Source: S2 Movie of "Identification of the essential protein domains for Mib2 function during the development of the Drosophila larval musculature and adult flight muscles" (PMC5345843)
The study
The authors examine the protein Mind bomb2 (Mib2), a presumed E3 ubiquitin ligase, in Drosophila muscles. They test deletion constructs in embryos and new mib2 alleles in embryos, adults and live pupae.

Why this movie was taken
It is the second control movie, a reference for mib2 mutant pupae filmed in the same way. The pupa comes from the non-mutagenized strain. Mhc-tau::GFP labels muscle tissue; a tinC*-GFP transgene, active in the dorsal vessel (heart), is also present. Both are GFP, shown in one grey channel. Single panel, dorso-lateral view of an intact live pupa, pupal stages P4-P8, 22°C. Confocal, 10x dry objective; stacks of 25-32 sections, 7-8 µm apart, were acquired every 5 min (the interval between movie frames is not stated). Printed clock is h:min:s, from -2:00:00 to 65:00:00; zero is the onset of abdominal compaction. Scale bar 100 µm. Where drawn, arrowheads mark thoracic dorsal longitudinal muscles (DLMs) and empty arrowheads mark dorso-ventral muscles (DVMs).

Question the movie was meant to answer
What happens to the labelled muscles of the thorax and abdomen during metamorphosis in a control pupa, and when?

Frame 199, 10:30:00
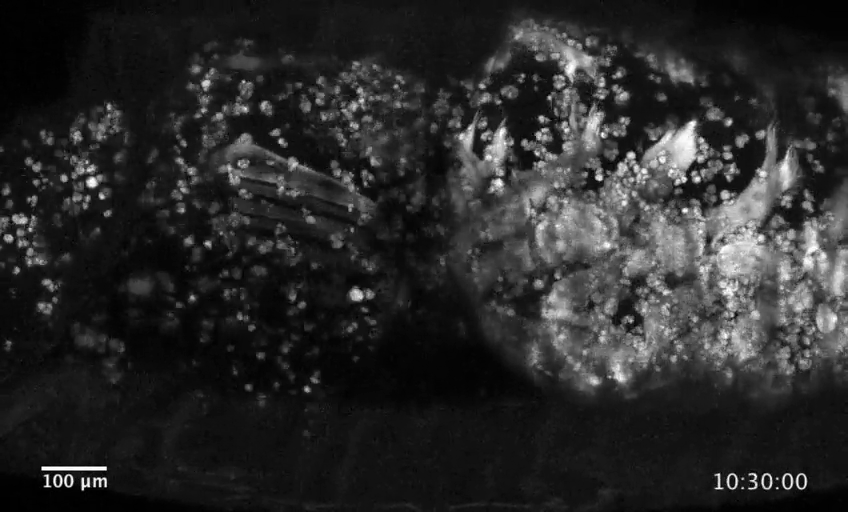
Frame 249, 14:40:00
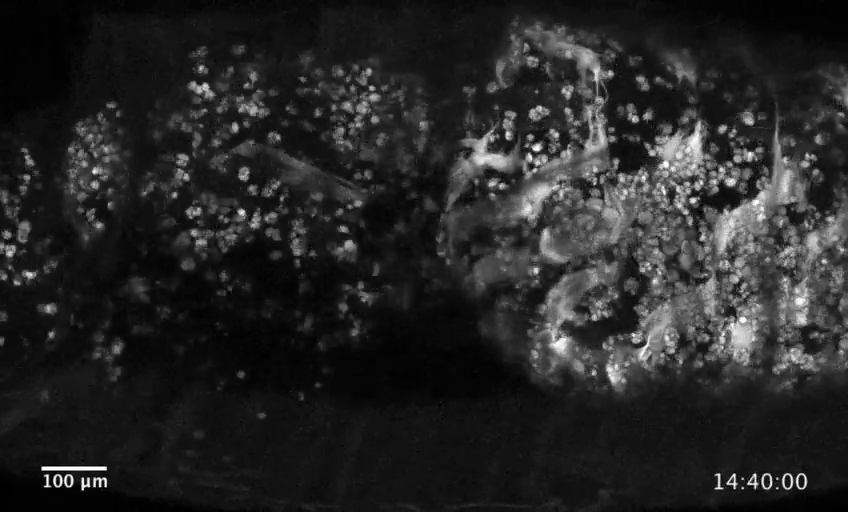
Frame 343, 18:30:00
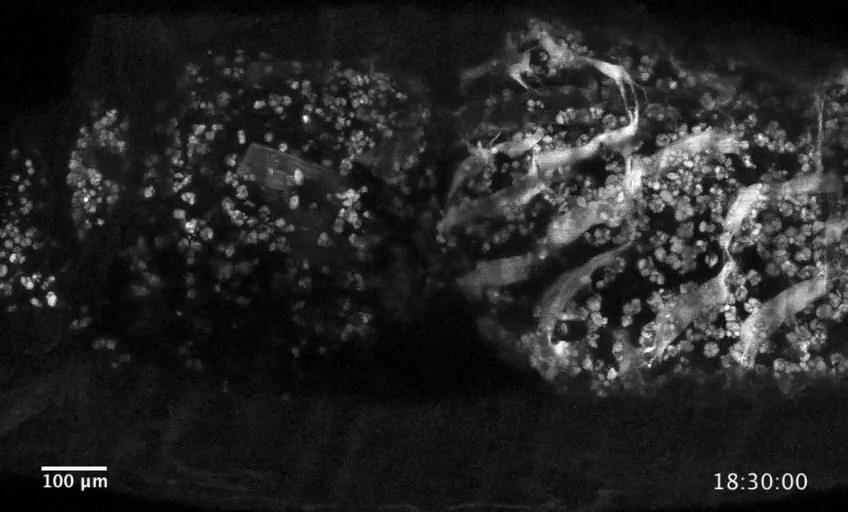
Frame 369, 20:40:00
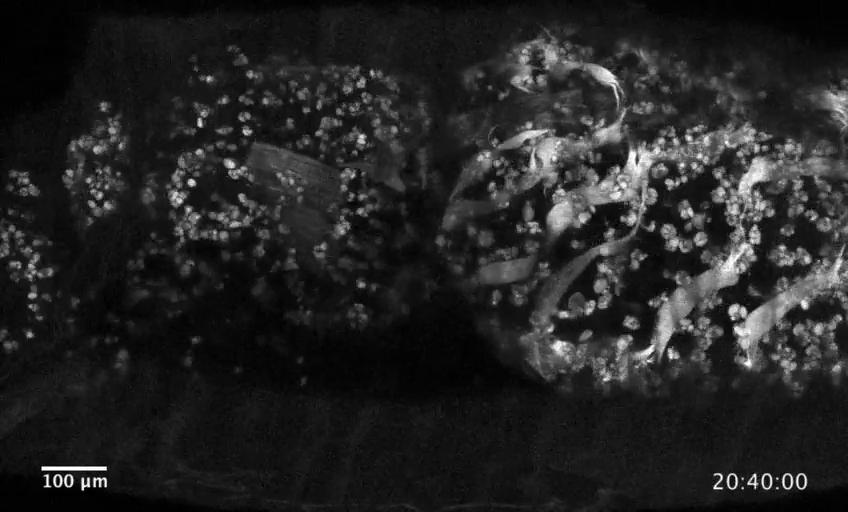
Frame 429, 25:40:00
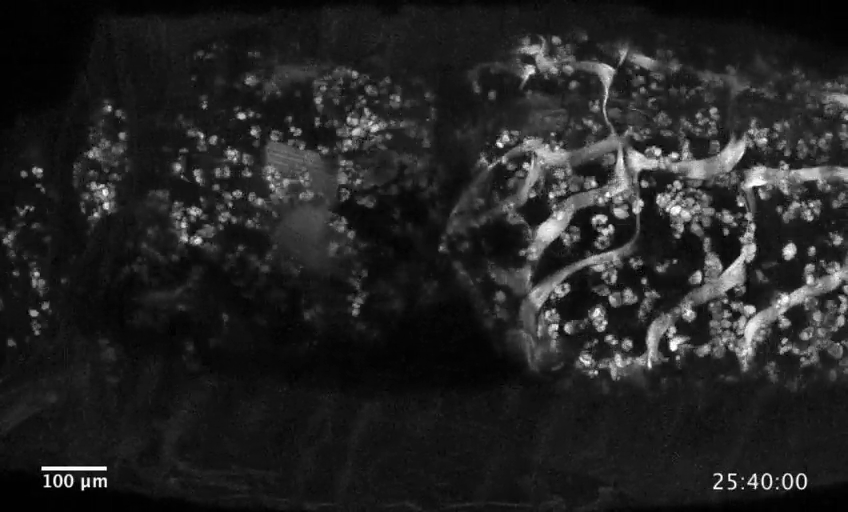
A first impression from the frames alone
Fibre ends are drawn out along the segment border toward the midline, perhaps dragged by the moving epidermis. Seen: from about 7:30 several persistent fibres carry horn-like tips that point toward the midline. By 18:00-26:00 some fibres bend sharply and continue as a thin GFP-positive strand running along the segment border to the next fibre. The strands carry Mhc-tau::GFP, so they probably belong to muscle and not only to tendon cells. The direction, along the border and not along the fibre axis, is not what shrinking alone would produce. Inference: attachments could be carried dorsally on larval epidermal cells as histoblast sheets expand, so that the fibre end is stretched behind its moving anchor. Active growth of the fibre end along the border would look similar.

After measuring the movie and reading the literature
Pupal fly muscles grow sideways tips during remodelling
As surviving belly muscles of a fly pupa slim down and turn, their ends form thin strands along the segment borders, many pointing toward the back's midline; extensions of this kind are already described, and what causes them was not tested here.

The cause could not be tested: neither skin nor tendon cells are labelled, and the horns that could be followed disagree about mechanism. What can be said is that the shapes are real and of a kind already described.

When a fly becomes a pupa most larval belly muscles break up, but some oblique dorsal muscles survive, slim down and turn. The first reader saw their ends drawn into horns and strands along the segment borders. Close views confirm this at 3 of 3 sites followed: tapered tips, frayed filaments, then bent fibres continuing as thin strands to a neighbour. They change gradually, the case is still vertically, and the label freezes do not create them. Similar shapes are clear in 2 of 4 other movies, a control and a mib2 mutant, and weak or blurred in the other two.

Two early horns could be read over time. In one the solid tip stays near y 125-130 from about 3 to 13 h while the narrow region spreads into the broad end behind it and the body shifts away from the midline: old attachment left behind. In the other, on the far side of the midline, the tip advances some 20 px while its body hardly moves: real extension. A mixture is most likely.

Drag by the skin is weakened, not excluded. Larval epidermal cells are reported to move dorsally only after about 28 h from puparium formation, roughly 26 h on this clock and after the strands formed; from then on the two fibres flanking the midline separate. But those fibres had converged at 15-21 h, one tip did advance, and the borders shifted posteriorly at 14.5-18 h, so attachments do move here.

At one anterior border, horns from left and right muscles meet, at least in projection, as a strand over the midline. Gap signal at 24.8 h is 44.6 against 4-6 beside it. The fibres are 160 µm apart at 14.8 h, 90 µm at 20.8 h and 160 µm at 30.8 h. This is clear in 1 of 5 pupae, and the fibres part while the strand is still bright, which does not favour strong pulling.

The source paper says these muscles persist and appear remodelled; its Figure 7 shows such shapes unremarked. PMC4785973 already reports rotation toward the midline with extensions perpendicular to it that later vanish; I read the text, not its figure. The finding is therefore confirmed as an observation, essentially known, and unresolved as to cause.

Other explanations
1. Anchors dragged on moving larval epidermis (first reader). Needed test, tracking epidermis, cannot be run: it is unlabelled. For: fibre bodies converge on the midline at 15-21 h; the far-side horn of B advances toward the midline; borders shift posteriorly at 14.5-18 h, so attachments or their surroundings do move. Against: in PMC3314956 larval cells start to move near 26 h APF, posteriorly to about 28 h and dorsally afterwards. By the source's conversion (8 h + t/1.3), 28 h APF is about 26 h on this clock, after horns and strands formed; after that the pair-B bodies move apart; horn A's tip does not advance. The timing comes from other animals and a conversion, so it weakens rather than excludes the idea, and the posterior border shift here is earlier than the published onset. Probability as main cause 0.15.
2. Active growth of fibre ends alone. For: advancing far-side horn in B, frayed tips and filaments beyond the tip in A. Against: still solid tip in A. Probability 0.2 alone; likely part of the mixture.
3. Remnants of histolysed muscle, or a tendon or other cell row. For: dense debris, ambiguous signal before 10 h. Against: continuity with fibres, persistence for hours. Probability 0.1 (can overlap with others).
4. Drift, splice or projection artefact. Against: gradual change, fixed case, repeats in S1 and S4. Probability 0.03 for horns; about 0.3 that the midline bridge is two overlapping ends rather than a join.

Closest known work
Nearest: PMC4785973 (opened; passages read; figure and video not viewed). In the first 25 h after head eversion the dorsal internal oblique muscles 'rotated towards the midline of the pupa, resulting in extensions that were perpendicular to the midline (arrows)', lengthened about 40%, then shortened to +60 h 'as the extensions vanished'; yki knockdown delays the shortening. Same: direction, period, fate. Left over: fibre-to-fibre strands along a border, one apparent bridge over the midline (1 of 5 pupae), and one still versus one advancing tip. Its figure might show some of these.
PMC4855724 (opened): atrophy and rotation of the fibre; AMPK loss causes detachment.
PMC3521216 (opened): thinning; strands not in passages read.
PMC5249261 (opened): thinning and T-tubule remodelling; strands not in passages read.
PMC3314956 (opened): timing of larval epidermal migration; not about muscle.

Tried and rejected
Fixed-band kymographs lost strands as borders moved in x and picked up debris; replaced by border-following strips. First measurement script failed and was rerun. The second drift box in a check includes the scale bar and is ignored. Row widths fail where debris sits on the ridge, so horn lengths are approximate. Pair-B body positions before 11 h are noisy and unused. My first wording made the retained footprint the main source of early horns from one horn; the far-side horn of pair B advances in a check, so that claim was withdrawn and 'epidermal drag not supported' softened to 'cannot tell'.

